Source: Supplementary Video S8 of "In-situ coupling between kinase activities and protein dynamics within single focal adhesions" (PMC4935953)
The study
The authors target FRET biosensors for Src or FAK kinase activity to focal adhesions (FAs) of MDA-MB-231 human breast cancer cells adhering to fibronectin-coated glass, track single FAs, and compare the timing of kinase activity and FA structural change.

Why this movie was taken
It follows one representative FA in part of a cell expressing the FAT-Src biosensor; no inhibitor treatment is mentioned. Both panels show the same grey YPet fluorescence images (biosensor, used as a readout of FA structure). The tracked FA is overlaid in colour. Left ("Ratio"): colour gives its average ECFP/FRET ratio, which reports Src activity. Right ("Intensity"): colour gives its total YPet intensity. Cold colours are low values, hot colours high. 100x objective, 11 frames; the printed clock runs from 0.0 to 15.6 min. No scale bar is visible in the frames shown. The cell line is taken from the main text, not the video caption.

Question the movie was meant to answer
How do Src activity and total YPet intensity change over time in a single FA, and how are the two changes timed relative to each other?

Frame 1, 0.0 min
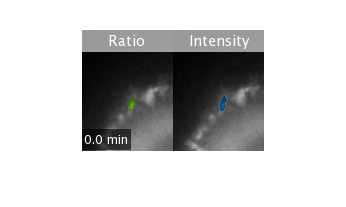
This breast cancer cell grips fibronectin through focal adhesions, clusters in which integrins bind the matrix outside and, via talin, vinculin and paxillin, the actin cytoskeleton inside. From other work, Src and FAK act in these clusters, phosphorylating paxillin and p130Cas, and can promote both new adhesion growth and turnover. The FAT domain, from FAK, docks the biosensor in adhesions, largely through paxillin (PMC2246129). When Src phosphorylates the sensor's substrate peptide, the neighbouring SH2 domain binds it, FRET falls and the ECFP/FRET ratio rises. Total YPet intensity instead reports how much sensor the adhesion holds, a stand-in for its size and scaffold content. Following both in one adhesion tests whether kinase activity leads, follows or accompanies structural change.

At the start, the tracked adhesion is a small, elongated plaque at the cell margin, in a row of other adhesions beside a larger, brighter cluster. Its total intensity sits near the low end of the scale while its ratio is mid-range. The scale carries no values, so Src activity is intermediate only relative to this display. The plaque is probably young, but a shrinking one could look the same. The diffuse signal in the cell body is probably undocked cytosolic sensor.

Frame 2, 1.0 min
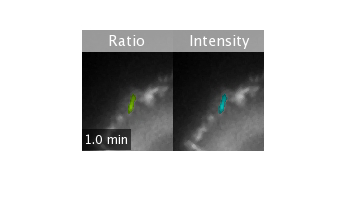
The adhesion is assembling: within a minute it takes on more scaffold, its total YPet intensity stepping up though still in the lower part of the scale, and it lengthens at both ends along its original axis. This favours the earlier reading of a young adhesion over a shrinking one. Growth along the axis would fit recruitment of integrin, talin and paxillin along the line of actin pull, with new paxillin providing docking sites for the FAT domain, but neither force nor paxillin is measured here. Some of the gain may come from the outline now taking in a faint spot that lay just off the inner end.

The ratio edges up only slightly, so Src activity per sensor is at most a little higher. Since the ratio is an average, extra sensor alone should not raise it. Both readouts are moving the same way, but one interval cannot show which leads. Neighbouring adhesions stay largely in place, so the growth looks local rather than a shift of the whole margin.

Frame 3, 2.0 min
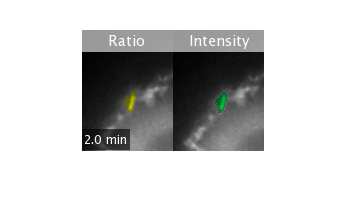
The adhesion keeps taking on scaffold, and Src activity within it now climbs more clearly: total YPet intensity reaches mid-scale while the average ratio moves into the upper-middle range. Growth has changed direction. The dense core keeps roughly its length, and a dimmer lobe appears on its flank facing the cell's outer edge. The lobe is probably sparse new adhesion material, perhaps small integrin clusters forming under advancing membrane and merging with the plaque. It could also be faint margin signal that the outline now captures, which would inflate the total without much real assembly.

The ratio rise is harder to attribute to added area alone, though a high-ratio lobe could lift the average. More phosphorylated sensor could mean newly recruited active Src, or Src switched on in place by integrin and FAK signalling; a single averaged value cannot separate these. Both readouts have now risen over two successive intervals, so they look coupled, with no lead resolved at one-minute sampling.

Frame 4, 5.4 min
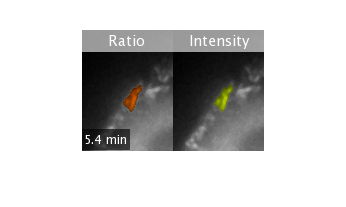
The adhesion is still assembling, and Src activity in it keeps rising, while the cell margin pushes outward around it. Over 3.4 minutes total YPet intensity moves from mid-scale into the upper-middle range, while the average ratio climbs toward the top of its scale. The outer flank lobe, faint before, now stands about two-thirds as far above its surroundings as the core does, which favours real scaffold recruitment over captured margin signal. The plaque also sends a tapering tip outward into the newly covered ground, so its broad, wedge-like form may reflect merging small adhesions or a shifting direction of actin pull.

Beside the neighbouring cluster the margin advances by roughly half the tracked adhesion's starting length. The cluster, now set back from the edge, dims and shrinks while spots ahead of it brighten, so old adhesions are probably turning over behind a protruding edge that builds new ones. YPet bleaching could also raise the ratio, but the cell-body signal does not fall. High Src activity here accompanies growth, not disassembly. It may support recruitment by phosphorylating paxillin, or simply follow integrin clustering; the gap since 2.0 minutes resolves no lead.

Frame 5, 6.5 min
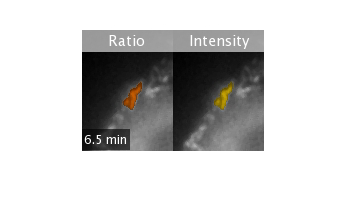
The adhesion goes on taking in scaffold, but Src activity in it has stopped climbing. Total YPet intensity moves another step up its scale, while the average ratio stays near the top or slips very slightly, a change too small to call a decline. This is the first interval in which the two readouts part. Src activity may be levelling off before assembly does, as if kinase and phosphatase activities had come into balance while docking sites still accumulate. Newly arrived, unphosphorylated sensor could also dilute the average, or the sensor could be near saturation.

Growth is now mostly at the tapering tip, which extends further along the margin, while the inner end holds its place. The flank lobe and core are separated by a dimmer seam, which supports merging of small adhesions over uniform thickening. The neighbouring cluster dims a little more, so nearby adhesions still remodel independently, and perhaps release components that the growing one can use.

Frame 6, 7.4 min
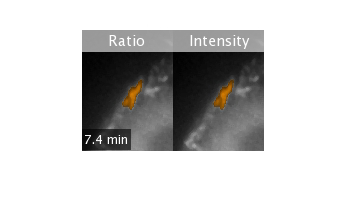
Src activity in the adhesion now falls while scaffold keeps accumulating: the average ratio drops from near the top of its scale to the upper-middle range, and total YPet intensity climbs another step. The slight slip at 6.5 minutes was therefore probably the start of this decline, though one clear step cannot show whether Src activity has peaked or only dipped. Phosphatases may now outpace Src, or active Src may be leaving. New, unphosphorylated sensor could still dilute the average, but sensor saturation and YPet bleaching fit poorly, since neither would lower the ratio.

The plaque grows denser through its middle and its tip lengthens only slightly, so growth is now more consolidation than extension. The seam beside the flank lobe persists about as deep as before, so lobe and core remain distinct and any merging is not advancing. The neighbouring cluster thins further and the nearest adhesions in the row fade, which fits turnover around a growing plaque, though the whole cell also dims by about 5% here, so part of the fading is not local.

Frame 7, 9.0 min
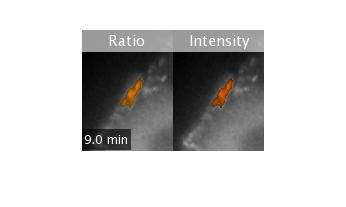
The adhesion keeps loading scaffold while its Src activity holds: total YPet intensity steps into the upper part of its scale, and the average ratio stays in the upper-middle range, so the drop seen by 7.4 minutes has paused. With the ratio steady as sensor accumulates, new sensor must be phosphorylated to about the same average extent as the rest. That weakens simple dilution as an explanation for the earlier fall and suggests kinase and phosphatase activities are near a new balance.

The plaque does not broaden, so much of the gain is probably denser packing, most evident in the outer tip, where a second dense node now rivals the core. At the opposite end, the seam between flank lobe and core opens into a notch with a small gap, so the two prongs are separating there, perhaps because they are pulled by different actin bundles or losing material between them. The cell margin advances again, by nearly half the adhesion's starting length at the tip, and the neighbouring cluster behind it breaks into smaller, dimmer spots, consistent with continued turnover.

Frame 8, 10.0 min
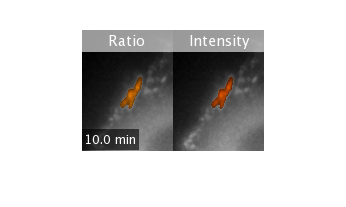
The adhesion is still adding scaffold, though in small steps, while Src activity per sensor holds or edges up: total YPet intensity moves a little higher in the upper part of its scale, and the average ratio stays in the upper-middle range with at most a slight rise. The fall in Src activity seen by 7.4 minutes has therefore not continued, so it may have been a fluctuation around a sustained level rather than the start of shutdown.

The outline grows by only about 5% and the plaque does not brighten within it, so the small gain comes from slight spreading rather than denser packing; the outer tip, which had just thickened, even thins a little. At the inner end, the gap between the two prongs is now an open notch, which supports their separation, perhaps along different actin bundles. The row of adhesions beyond that end now resolves into discrete spots. Some may be newly forming, but a slight focus change would also sharpen them, which weakens the earlier reading that this row was simply fading through turnover.

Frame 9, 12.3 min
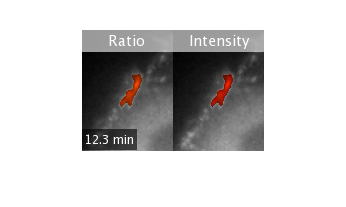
Src activity in the adhesion climbs again as assembly continues: over 2.3 minutes the average ratio moves from the upper-middle range back toward the top of its scale, and total YPet intensity nears the top of its own. The fall at 7.4 minutes was therefore a dip within a longer rise, and the two readouts are again increasing together with no lead resolved.

The cell margin protrudes all along the visible edge, by about a third of the adhesion's starting length, and growth returns to the outer tip, which extends and widens into a hooked lobe facing the cell's outer edge. Faint signal surrounds this lobe and a dim new spot appears just outside the plaque, so the advancing membrane is probably seeding integrin clusters there. Those clusters could supply freshly activated Src, though the single average cannot show where activity rose. The plaque's dense nodes stay in place, so it grows by addition at the tip, not by sliding. The inner prongs shorten slightly and their notch becomes shallower, hinting at modest loss there. The nearest spots of the neighbouring cluster fade further, consistent with continued local turnover.

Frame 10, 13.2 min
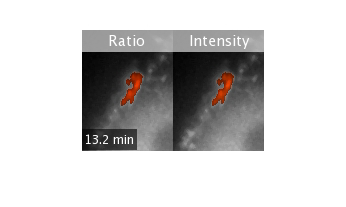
The adhesion spreads again at its outer end and Src activity edges upward, but whether it is losing scaffold is not settled. The colour-coded total YPet intensity eases back from near the top of its scale, yet the outlined area grows by nearly a fifth and the plaque looks no dimmer, so brightness summed within the outline rises by about a tenth. The two disagree; the coded total may be smoothed over time or background-corrected. The older body keeps its brightness while the whole cell body brightens by about 9%, so it could be slightly less dense relative to the cell, or the brightening may not apply to adhesions. YPet bleaching fits poorly with a brightening cell.

The outer tip rounds out and hooks back along the cell margin, joining the dim spot that lay just outside at 12.3 minutes. That supports the idea that small peripheral clusters form there and merge into the plaque, although the outline may simply have bridged faint signal. Such young clusters could raise average Src activity. Alternatively, Src may be starting to promote turnover, but one interval cannot tell these apart.

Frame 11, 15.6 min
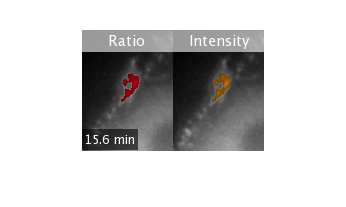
The adhesion is disassembling while its Src activity reaches its highest level: total YPet intensity falls to the upper-middle range as the average ratio rises to the top of its scale. The plaque loses about a third of its area, and its summed brightness drops by roughly 40%, against about 13% dimming of the whole cell body, so scaffold is really leaving. The loss comes mainly from parts that drop out, because what remains dims about as much as the cell does. The inner end loses most: one prong fades to a faint remnant and the other thins to a tail, while the outward-facing flank hollows out, leaving the hooked lobe on a narrow bridge. The row beyond the inner end resolves clearly, which argues against simple defocus.

Other work links Src to adhesion turnover, since Src-deficient fibroblasts keep unusually stable adhesions (PMC2653743), and high activity here fits that role. Alternatively, less phosphorylated parts may have left first, raising the average. YPet bleaching can explain little, since the cell body is only about 5% dimmer than at the start. Meanwhile a bright spot stands out on a margin protrusion beyond the outer tip, probably a new adhesion.

Overall, both readouts rise broadly together during assembly, then part as scaffold is lost; one adhesion sampled this coarsely cannot establish cause.

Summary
This cell anchors to fibronectin through focal adhesions, integrin-based plaques coupled to actin that also host Src signalling. The tracked adhesion begins at 0.0 min as a small plaque at the cell margin, with low total YPet intensity and mid-range Src activity. By 5.4 min it has assembled into a broad wedge, and both readouts have risen, with Src activity nearing the top of its scale. Assembly continues at 7.4 min, but Src activity dips. It then holds and climbs again by 12.3 min, when coded total intensity is at its maximum and the plaque has extended outward along the margin. Throughout, the cell margin protrudes, by more than the adhesion's starting length at its tip, so the plaque grows into newly covered ground. At 13.2 min it still spreads, and its coded intensity eases while its visible brightness does not. By 15.6 min it loses about a third of its area and fragments around a hollow, while Src activity is highest. The neighbouring cluster fades as the edge moves past it and new spots appear ahead. Integrin clustering probably recruits and activates Src, which may promote both assembly (PMC4683442) and turnover (PMC2653743).

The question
The movie answers this partly. Src activity and total YPet intensity rise together from 0.0 to 5.4 min, with no resolved delay at onset, and both rise again by 12.3 min. The coupling is not strict: at 7.4 min Src activity has dipped while intensity has risen, and by 15.6 min Src activity is highest while intensity has fallen. By 5.4 min each readout has covered about two-thirds of the display range it will span, so neither clearly leads. The colour scales carry no values, and the coded total does not follow visible brightness at 13.2 min, so it may be smoothed across frames, which would blur short lags. One adhesion, sampled at one- to several-minute intervals, cannot establish cause. Bleaching explains little of the final divergence, since the cell body ends only about 5% dimmer than it began.

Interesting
1. Src activity stays high as the plaque loses scaffold (clear by 15.6 min). Src may promote turnover, or less phosphorylated parts may leave first. The divergence is clear; its meaning is uncertain. Acute Src inhibition at peak intensity, with a phosphorylation-dead sensor as control, would test this.

2. The plaque extends outward while its inner end retracts (clearest from 5.4 to 15.6 min). Its dense nodes stay nearly in place from 9.0 min, so it probably follows the advancing margin by adding integrin clusters at one end and losing them at the other, rather than by sliding. I am moderately confident; merging or outline errors could mimic it. TIRF imaging of photoactivatable integrin or paxillin would test molecular exchange, and pixel-level ratio maps would show where Src is active.

3. The neighbouring cluster fades while this plaque grows (from 2.0 to 12.3 min). The simplest reading is that the protruding edge leaves the cluster behind and it turns over. Sharing of limited components or tension is possible, but confidence is low. Correlating many adhesion pairs with their distance from the moving edge, then photoactivating paxillin in one, would test transfer; traction microscopy during local laser ablation would test mechanical coupling.

